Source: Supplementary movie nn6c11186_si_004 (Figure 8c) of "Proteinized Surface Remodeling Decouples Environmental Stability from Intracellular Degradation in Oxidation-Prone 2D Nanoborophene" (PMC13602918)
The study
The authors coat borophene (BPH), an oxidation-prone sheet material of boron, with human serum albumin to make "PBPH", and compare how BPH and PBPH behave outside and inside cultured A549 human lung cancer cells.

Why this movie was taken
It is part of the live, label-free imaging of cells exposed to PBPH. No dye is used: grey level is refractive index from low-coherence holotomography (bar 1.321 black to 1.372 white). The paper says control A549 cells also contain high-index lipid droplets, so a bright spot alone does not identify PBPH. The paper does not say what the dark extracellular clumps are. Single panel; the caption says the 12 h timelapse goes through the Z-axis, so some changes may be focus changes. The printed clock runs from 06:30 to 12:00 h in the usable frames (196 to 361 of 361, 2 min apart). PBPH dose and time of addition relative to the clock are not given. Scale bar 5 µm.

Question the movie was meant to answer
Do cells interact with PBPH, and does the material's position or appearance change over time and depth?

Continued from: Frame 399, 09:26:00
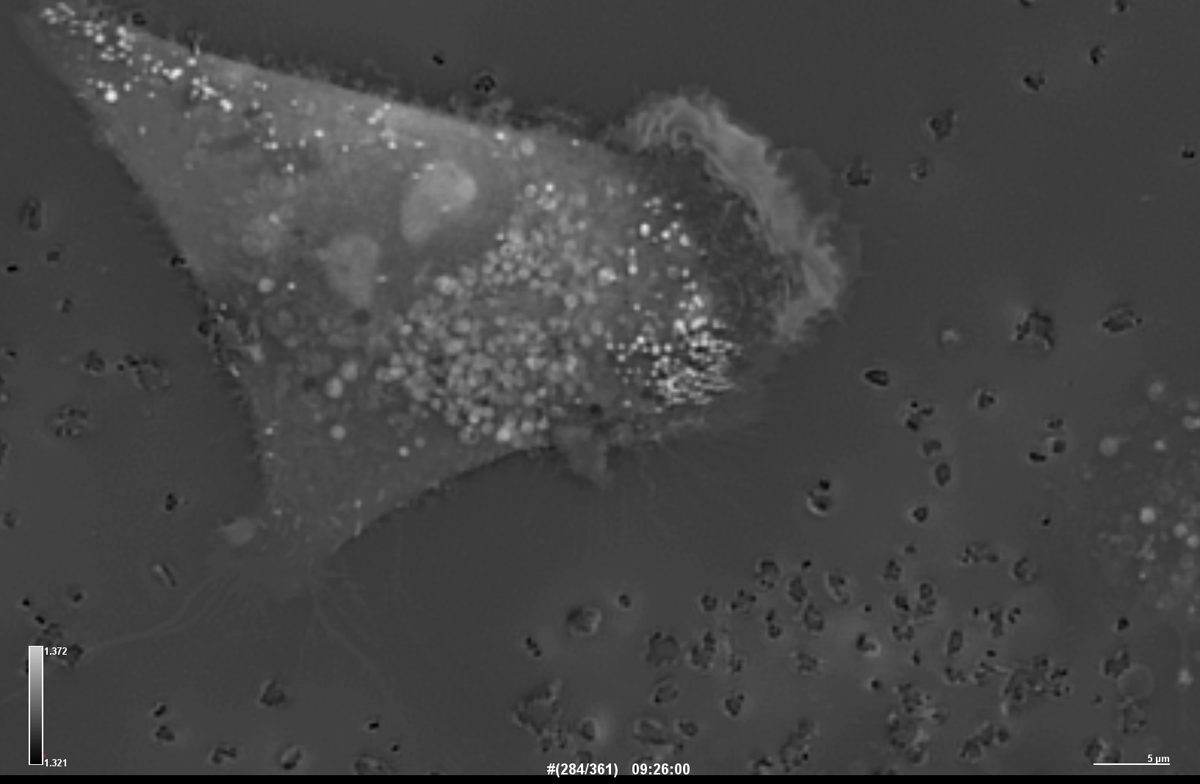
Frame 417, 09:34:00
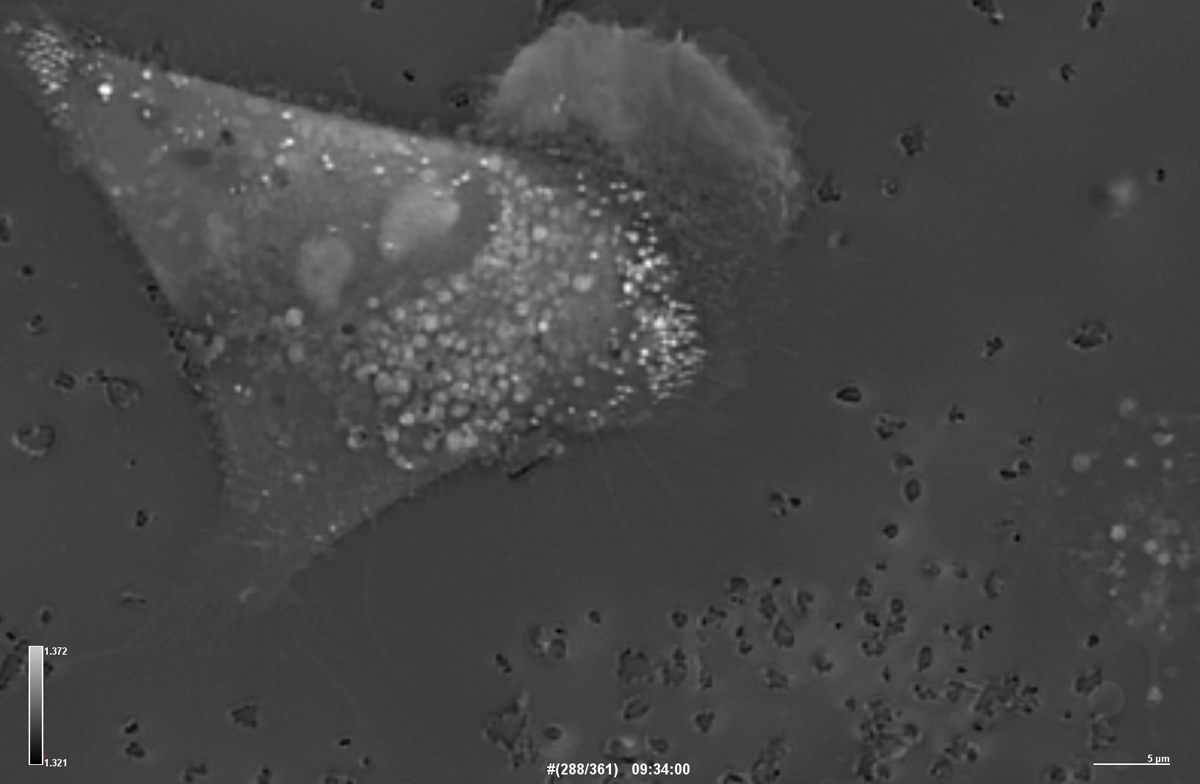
The cell is moving its protrusive wave back toward the nucleus's flank, the reverse of the sweep before 09:04, so the activity does not simply circle the front in one direction. By 09:30 the narrow ruffle had broadened into a sheet. It then gained about 6 µm on the nucleus's side while its granule-side end faded to thin fibres. Actin probably assembles at one end as it disassembles or contracts at the other. The old opposite-flank fold shrank to a ragged residue by 09:30, now holding a sharp, dark-edged object where the blurred body lay. This is probably the clump drawn in earlier, brought into focus, although folded membrane could look similar.

The front granules stretched from their patch into a crescent along the sheet's base, and the rear granules repacked into the tail tip. Against the clumps, the nucleoli advanced less than 1 µm.

Two dense specks now lie within the sheet: granules entering it or particles on its surface are both possible. Clumps bordering the sheet barely moved, so contact is plausible but neither dragging nor uptake is shown there.

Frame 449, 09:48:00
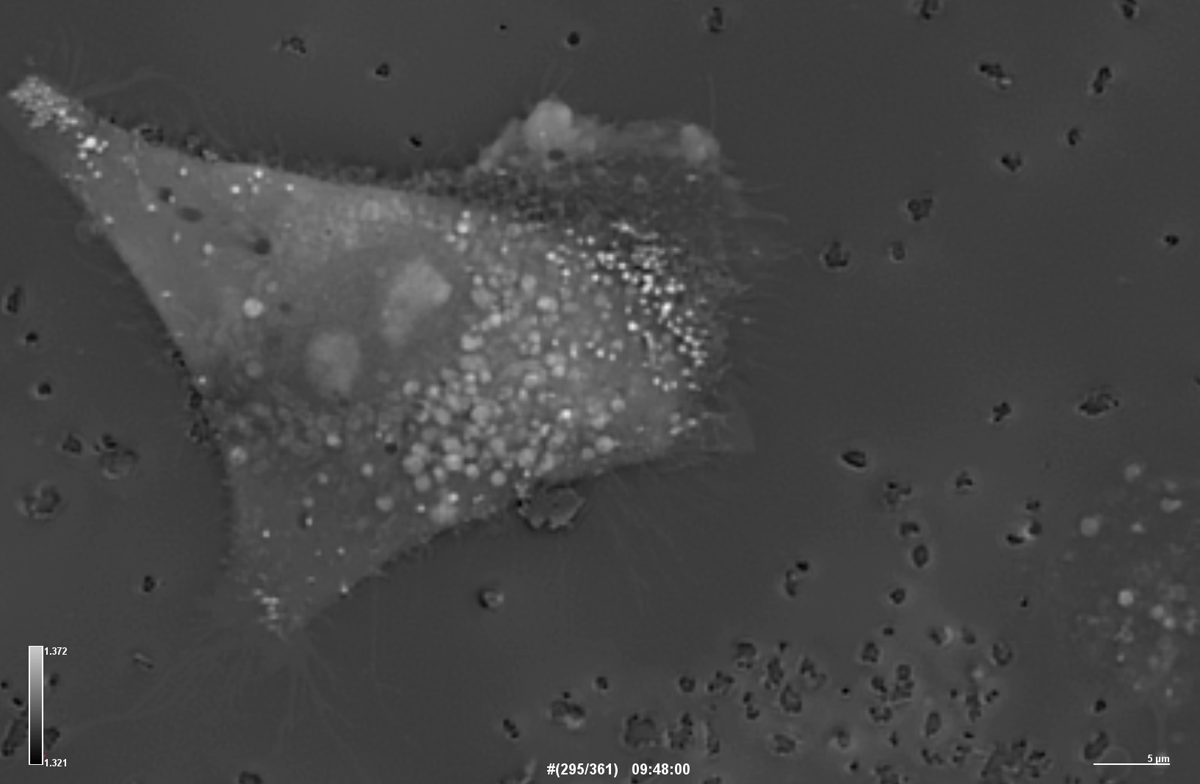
The cell is collapsing its front sheet instead of passing the protrusion on, so the wave seems to have stalled on the nucleus's flank. The granule-side end withdrew first and the other end held its place. By 09:42 the sheet had narrowed to a band, and by 09:48 to a low ridge with two dense knobs, leaving rough, low-index lamella and fine fibres. Probably actin assembly stopped and membrane crumpled inward. Such folding could trap fluid by macropinocytosis, but no closure is visible. No comparable sheet has replaced it.

Against the clumps, the nucleoli slipped about 1 µm away from the failing sheet, while the trailing corner pulled in 2-3 µm, leaving retraction fibres. The front granules loosened and shifted toward the sheet's base.

The dark-edged object on the opposite flank outlasted its fold and still abuts the margin, with the ragged outline of the free clumps, which favours adherent material over collapsed membrane. On the nucleus's flank a clump at the sheet's corner, still visible at 09:40, vanished as the edge crossed it by 09:42. A clump newly beside the opposite flank was elsewhere at 09:46 if it is the same particle, so it is probably drifting; uptake remains unshown.

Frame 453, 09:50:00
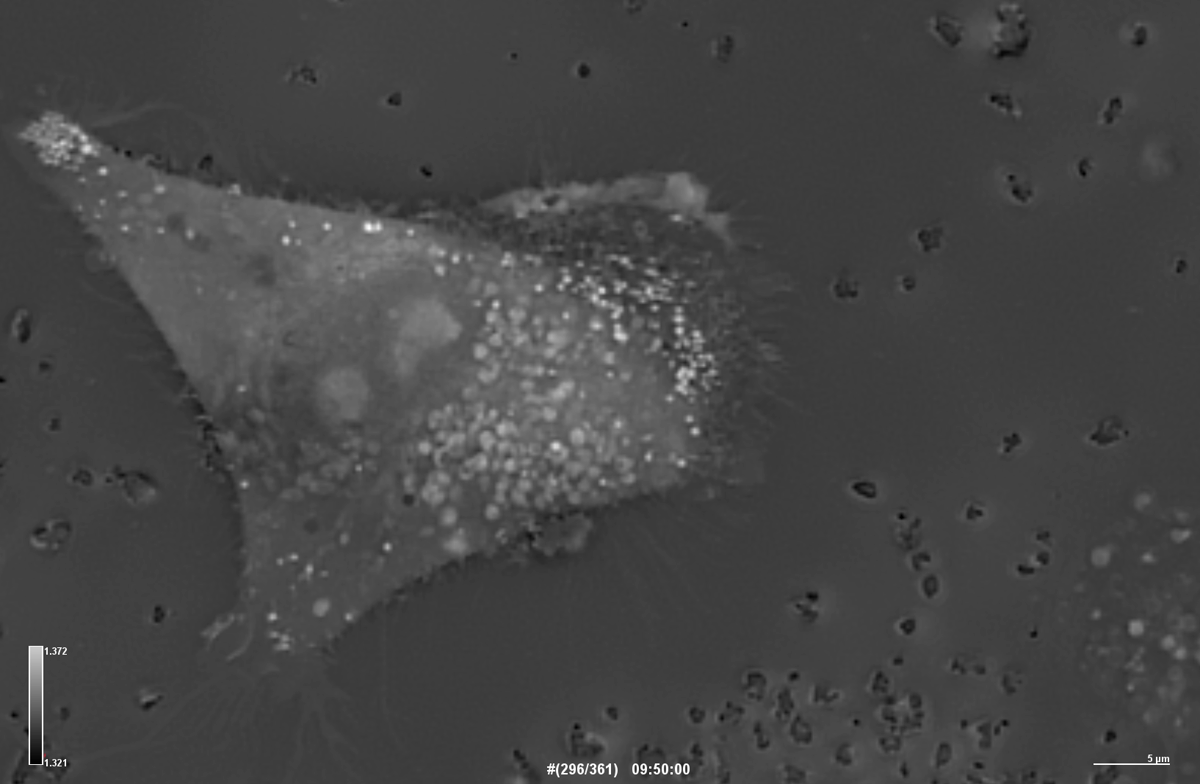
The cell is now drawing its failed front sheet back toward its body. After whole-field drift is subtracted, the crest has come in by about 3 µm in two minutes. The larger knob on the crest has flattened into a thin ridge, while the other persists a micrometre or two farther in. That speed fits actomyosin contraction pulling in membrane no longer supported by actin assembly. The nucleoli kept their place against the clumps, so the body absorbed none of this movement.

The front granules thinned out of their patch into a crescent along the sheet's base, and the tail granules packed into a tighter ball as the tip shortened by about 1 µm. Vacuoles blurred at the same time, so a focus shift may exaggerate the rearrangement. The trailing corner looks blunter, with a new ragged projection beside it.

The clump newly noted near the opposite flank is gone, supporting passing drift, though focus could hide it. The dark-edged mass still abuts that margin but looks less distinct; uptake remains unshown.

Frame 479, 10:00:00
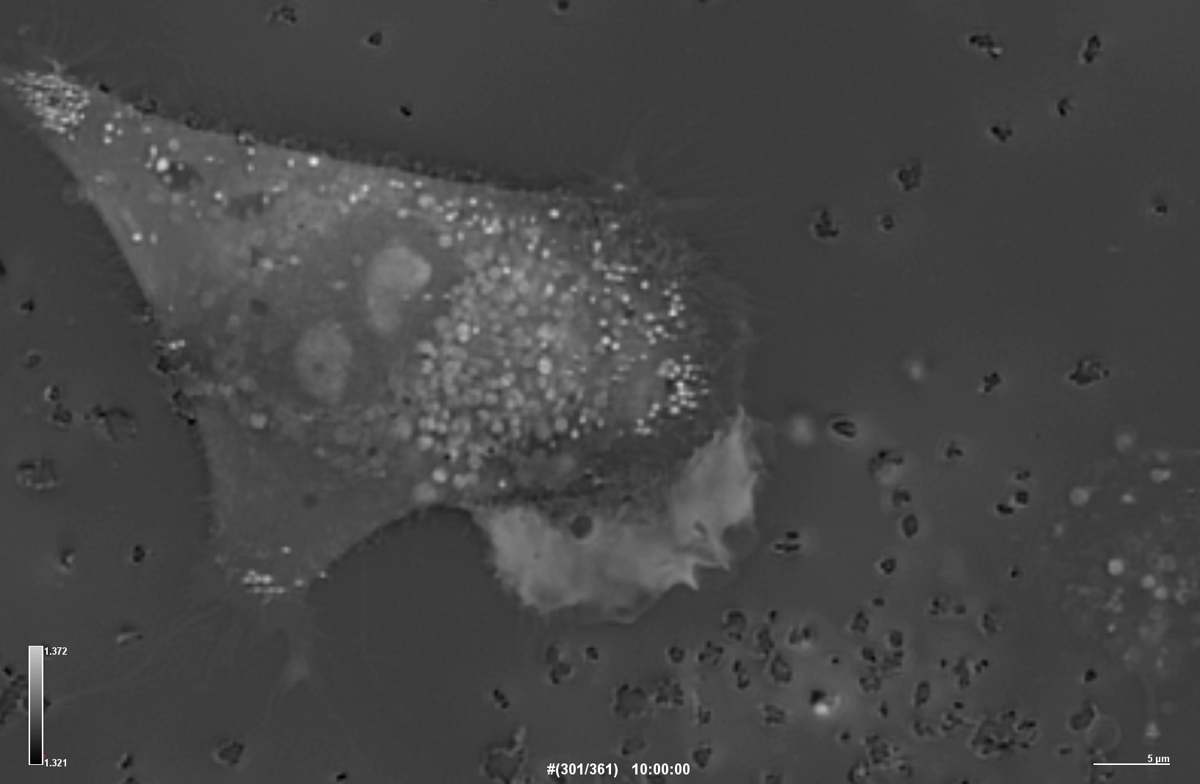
The cell has restarted protrusion on the opposite flank, where a residue of the old fold remained. The failed front sheet was nearly withdrawn by 09:54, when a ragged flap appeared beside the organelle cluster. It widened quickly and now forms a dense, spiky sheet reaching about 8 µm beyond that fold and extending toward the front. Actin probably re-ignited in a recovered region, this time spreading forward from the flank.

The front granules shifted several micrometres round the front toward the new sheet. Against the clumps, the nucleoli moved 1-2 µm toward that flank, while the trailing corner shortened onto retraction fibres.

A round, low-index spot about 1.5 µm wide appeared in the sheet at 09:58, first as a ring. It could be a new macropinosome, a gap or covered material. The dark-edged mass apparently stayed close to its substrate position as the sheet grew past it, now faint at the sheet's base. The cell may have covered it, but internalisation is unshown.

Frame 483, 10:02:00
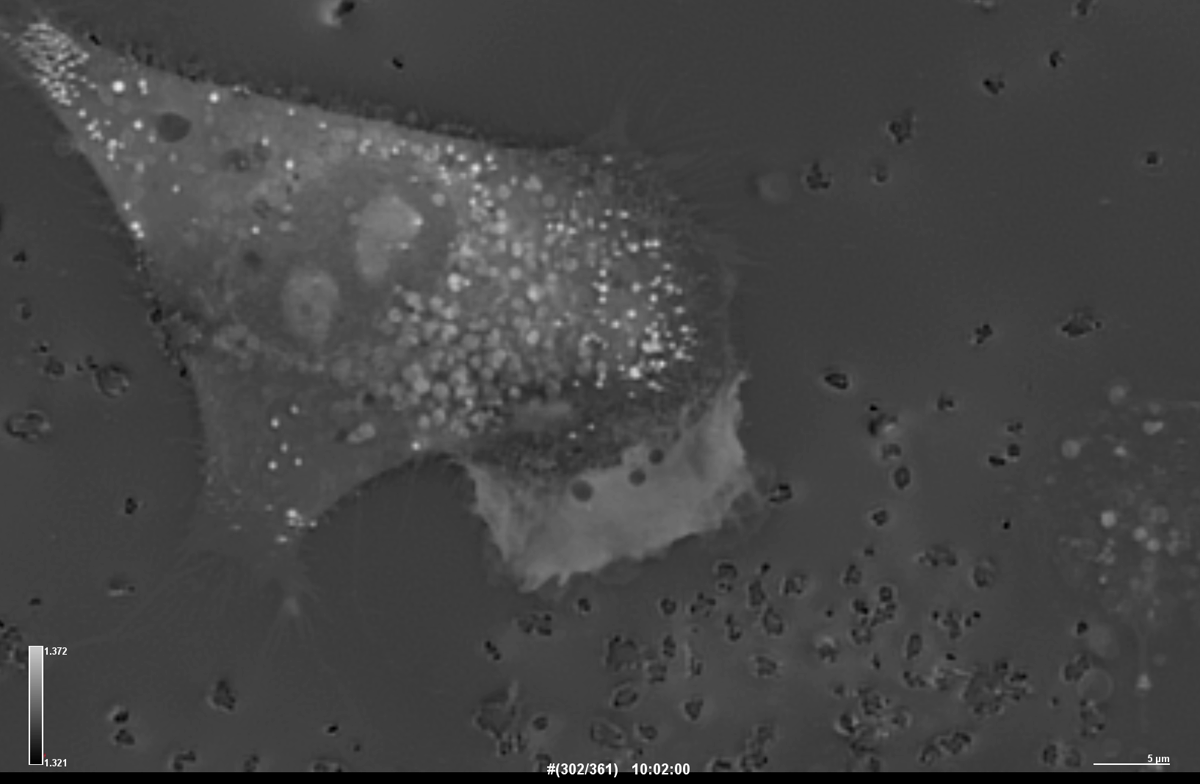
The cell is consolidating its new front sheet instead of extending it on all sides. The ragged notches have mostly filled in to leave a smoother edge, and only the corner beside the organelle cluster gained about 1-2 µm, so actin assembly is probably now concentrated there. Against the clumps, the nucleoli moved half a micrometre at most, so the body has not followed.

Two more round, low-index spots, each about 1 µm across, joined the first near the sheet's base. Smooth, uniform outlines suit fluid-filled macropinosomes better than irregular covered clumps, but gaps remain possible because no closure is visible. Their contents cannot be read from this contrast.

Dense granules in the trailing corner, previously in a row at its edge, now lie up to about 5 µm toward the nucleus. Microtubule transport could manage that in two minutes, though a vacuole near the tail sharpened at the same time, so a focus shift may contribute.

A clump just off the sheet's far corner kept its place; neither dragging nor uptake is shown.

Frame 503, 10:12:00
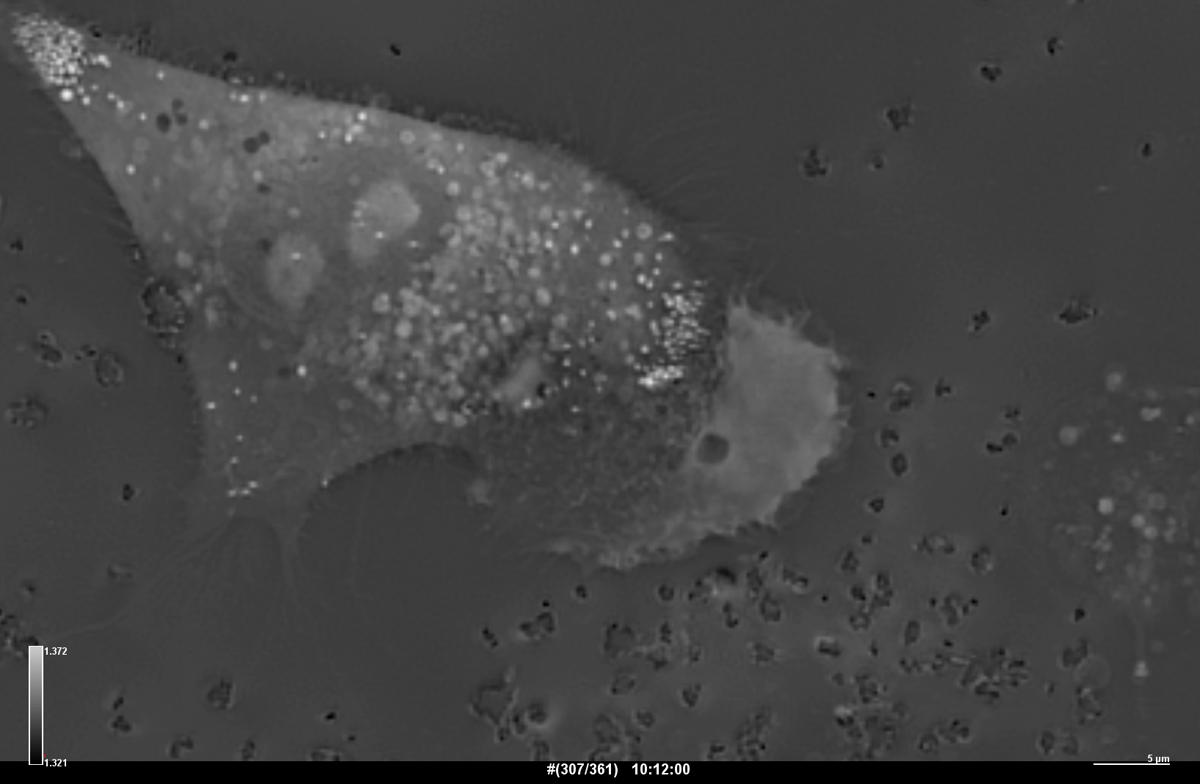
The cell has resumed a travelling protrusive wave, carrying its dense sheet from the opposite flank round to the granule-bearing front. From 10:06 the trailing half thinned into a fibrous, low-index lamella, while the front end gained about 6 µm; it looked ragged at 10:08, then smoothed. The abandoned lamella stays spread, so actin assembly probably moved on while adhesions still hold. Yet against the clumps the nucleoli slipped about 1 µm rearward.

The round spots probably merged into one compartment about 2 µm across, with two at 10:04 and one main spot by 10:06. It travels several micrometres with the sheet's base, favouring a fluid-filled macropinosome over a substrate-bound clump, though a moving gap remains possible.

Front granules condensed behind the sheet; tail granules repacked.

The clump off the sheet's corner disappeared as the edge crossed it, probably covered. The dark-edged mass behind the sheet, blurred again, lies about 2 µm farther in. Ragged, dark material has lined the rear margin since the first frame; by 10:06 part of it shows a clear ring-like outline, so it is more likely long-held material coming into focus than a new arrival. None of this shows uptake or identifies PBPH.

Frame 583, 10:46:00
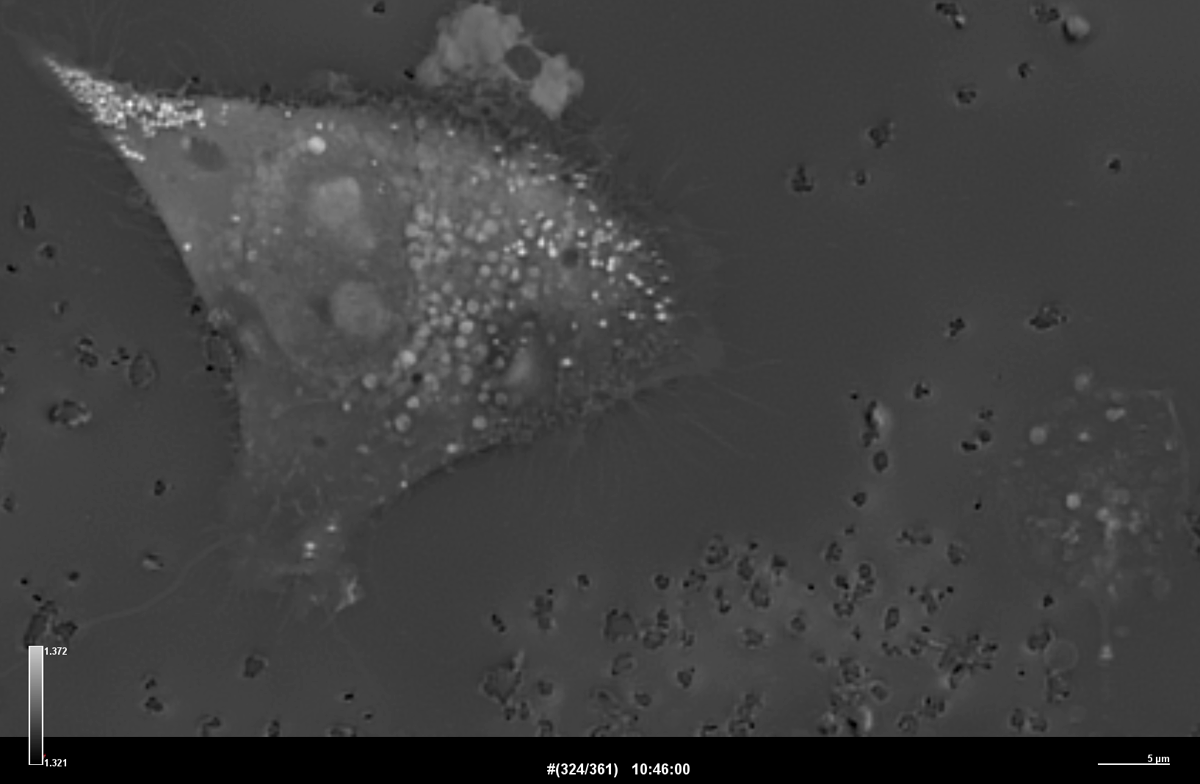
The cell has carried its protrusive wave across the whole front to the nucleus's flank, while its nucleus has turned almost in place. The sheet compacted by 10:18, thinned to a band with a new lobe ahead by 10:22 and left the front by 10:28. The abandoned lamella withdrew onto fine fibres as front granules fanned out.

The line joining the nucleoli swung by about 40° between 10:28 and 10:36, then by another 15° or so. Their separation barely changed and their midpoint stayed within about 1 µm, favouring nuclear rotation over focus. Dynein on microtubules or actin flow could drive this.

The round compartment stayed with the sheet's trailing end until 10:22, gained a dense rim at the collapsing margin at 10:24-10:26, and from 10:30 lay inside among the front granules, drifting several micrometres inward. It can be followed almost frame by frame, so it is probably a macropinosome formed as the sheet folded back, although sealing is not resolved. In macrophages, ruffles fuse into macropinosomes that round up, detach and then move independently [PMC8355319]. Its low index suggests fluid. The sheet now holds another pocket or gap.

A rear-margin clump sits about 3 µm nearer the re-extended trailing corner, possibly dragged; uptake of material remains unshown.

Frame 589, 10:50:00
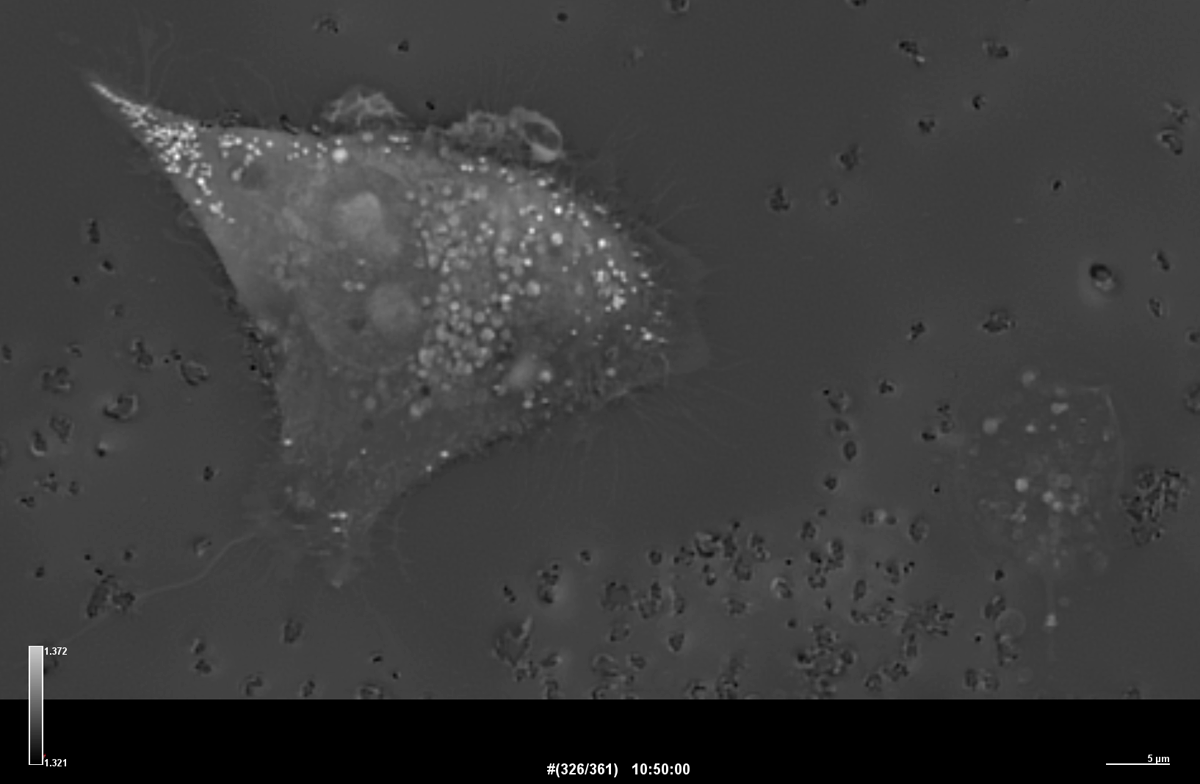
The cell is pulling in its sheet on the nucleus's flank while a smaller ruffle grows farther toward the tail, so the wave appears to be passing rearward along this edge. After correction for drift and rescaling, the sheet's edge withdrew about 5 µm in four minutes and the ruffle nearer the tail widened. Probably actin assembly is fading in the old sheet and starting beyond it.

The pocket in the failing sheet acquired a dense rim by 10:48 and came inward about 3 µm with it. Membrane folding into a macropinocytic cup could produce this, but so could thickening round a gap; closure is not visible.

Tail granules have spread from their tight pack along both edges toward the nucleus, probably by microtubule transport. The nucleus has almost stopped turning, its nucleoli staying within about 1 µm.

A clump beside the retracting sheet and the rear-margin clump both held their places, while one distant particle travelled well over 10 µm, presumably drifting in medium. Neither dragging nor uptake is shown.

